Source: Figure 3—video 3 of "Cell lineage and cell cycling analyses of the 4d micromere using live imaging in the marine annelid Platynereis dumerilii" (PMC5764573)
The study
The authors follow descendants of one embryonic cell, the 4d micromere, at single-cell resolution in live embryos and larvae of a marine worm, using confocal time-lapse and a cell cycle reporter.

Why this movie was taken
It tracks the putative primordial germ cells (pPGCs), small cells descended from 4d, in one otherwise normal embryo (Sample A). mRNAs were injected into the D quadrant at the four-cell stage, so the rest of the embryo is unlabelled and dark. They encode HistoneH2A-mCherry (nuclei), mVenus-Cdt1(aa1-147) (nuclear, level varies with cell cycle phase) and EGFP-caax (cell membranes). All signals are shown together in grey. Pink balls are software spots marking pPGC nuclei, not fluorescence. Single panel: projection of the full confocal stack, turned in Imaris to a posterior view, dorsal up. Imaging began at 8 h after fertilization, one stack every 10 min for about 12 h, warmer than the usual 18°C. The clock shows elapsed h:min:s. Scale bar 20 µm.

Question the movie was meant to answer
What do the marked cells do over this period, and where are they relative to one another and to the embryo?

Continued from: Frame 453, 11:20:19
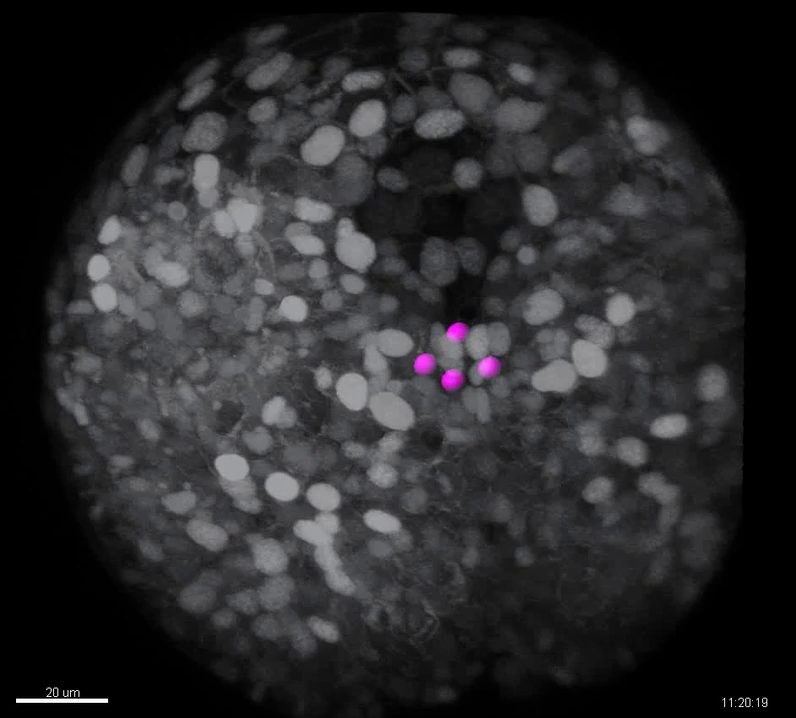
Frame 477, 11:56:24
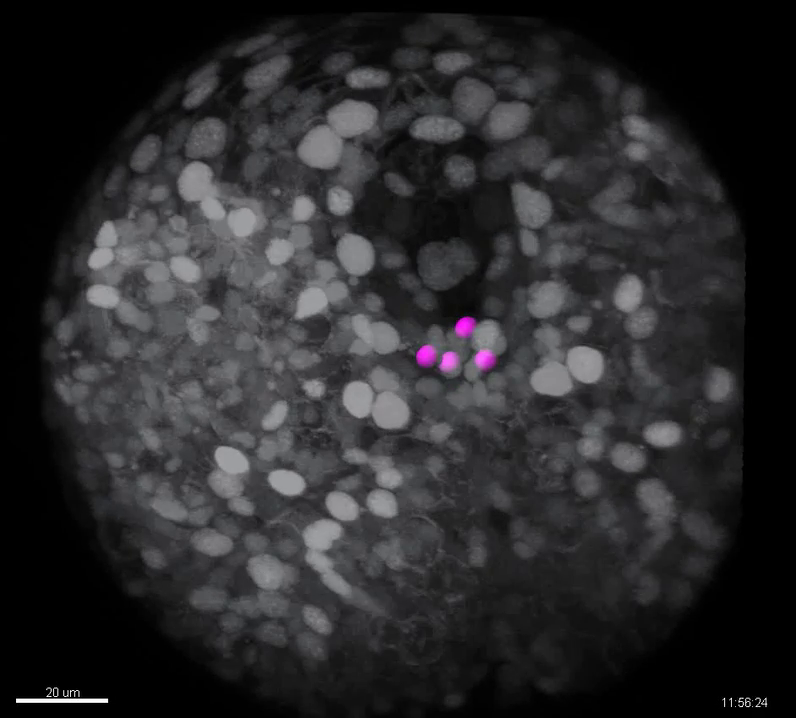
The four pPGCs end almost 12 hours of imaging undivided and regrouped at the midline. The gap between the central two closes from about 11 to 8 µm, mainly because the ventral one moves about 4 µm dorsally, mostly after 11:43. It comes nearly level with the outer two, whose span changes little (about 14 to 13 µm), leaving a row of three with one cell above. Small nuclei now crowd beneath it, so pressure from tissue closing ventrally is a plausible cause, though short-range motility would look the same. A lateral view of the same recording places them about 27–36 µm behind the posterior outline, so this regrouping happens inside the embryo, not at its surface.

Pairs of large, bright nuclei flank the cluster. On one side an elongated nucleus rounds up by 11:31 without dividing, so its shape probably reflected squeezing. Farther ventrally, another nucleus stretches into a thin taper toward the midline, consistent with continued flank spreading. The two nuclei above the cluster overlap again, without mitosis.

Staying undivided while neighbours cycle supports a prolonged arrest, although these merged signals cannot identify its phase.

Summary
Descendants of the D quadrant build the posterior trunk around four tiny cells that stop dividing. Other work says the two 4d daughters bud off these pPGCs in very unequal divisions, before the mesodermal bands form [PMC3348064]. At 0:00:00 all four are already present, in two pairs about 50 µm across, beside the mesoteloblasts and macromere 4D.

Through 3:00 their neighbours cleave rapidly, and 4D passes through mitosis between about 2:00 and 2:20, leaving a small nucleus in the yolky region and a larger one beneath the pPGCs. The pPGCs instead converge to about 18 µm and move ventrally, probably carried by the spreading sheet. From 4:30 to 12 h the cluster stays compact (about 10–19 µm) but repeatedly rearranges, often with reversals. It drifts about 20 µm dorsally while flank cells spread ventrally and largely cover the yolky gap. A lateral view of the same recording shows that over this time the cluster also sinks into the embryo.

Cells beside the pPGCs keep dividing, including 4d-lineage neighbours, so their quiescence is local. Jostling by these neighbours could explain the rearrangement, but active motility cannot be excluded.

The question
The movie answers this largely. Its clearest result is that the four pPGCs neither divide nor disperse in almost 12 hours: four marked nuclei persist from 0:00:00 to 11:56:24, while neighbours are in mitosis at 4:30:41 and 7:11:17. This agrees with labelling work in which the germ cells take up no EdU given after about 8 h [PMC3348064]. Left and right pairs become one midline cluster between 0:00:00 and 3:00:27. Relative to the embryo, it ends between the flanks, dorsal to the closing ventral tissue and ventral to two dim midline nuclei (9:10:23, 11:56:24).

Depth is hidden in this projection; the lateral view supplies it, with the pPGCs about 4–12 µm behind the posterior outline at 4:30:41 and 27–36 µm behind it at 11:56:24. Merged signals cannot identify an arrest phase, passive and active movement are not separated, and one embryo cannot show how variable this is.

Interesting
1. The pPGCs reverse from ventral to dorsal movement after about 4:30, while the flanks keep advancing ventrally, and this is when they begin to sink inward. The reversal may be the surface trace of internalization, with the cells uncoupling from the spreading sheet. The reversal and deepening are clear; the cause is a guess, and embryo tilt could add to the dorsal drift. Tracking in 3D against fixed landmarks, then ablating flank ectoderm or 4D, would test whether the cells are pushed, pulled or crawl.

2. 4D's mitosis at about 2:00 leaves two nuclei of very different size, and the small one moves out over the yolk ventral to the pPGCs. A similar small nucleus appears in the authors' two other samples. The macromere may have budded off one more small cell. The two nuclei are clear, but the cell boundary is not seen here. Membrane imaging in single planes, or dye injected into 4D, would show whether they share cytoplasm.

3. Large, bright, paired nuclei flank the cluster on both sides at 11:56. They may be symmetrical trunk precursors accumulating Cdt1 during a long G1. The pairing is clear, but the interpretation is weak. Separate reporter channels, EdU pulses and lineage tracking would test it.

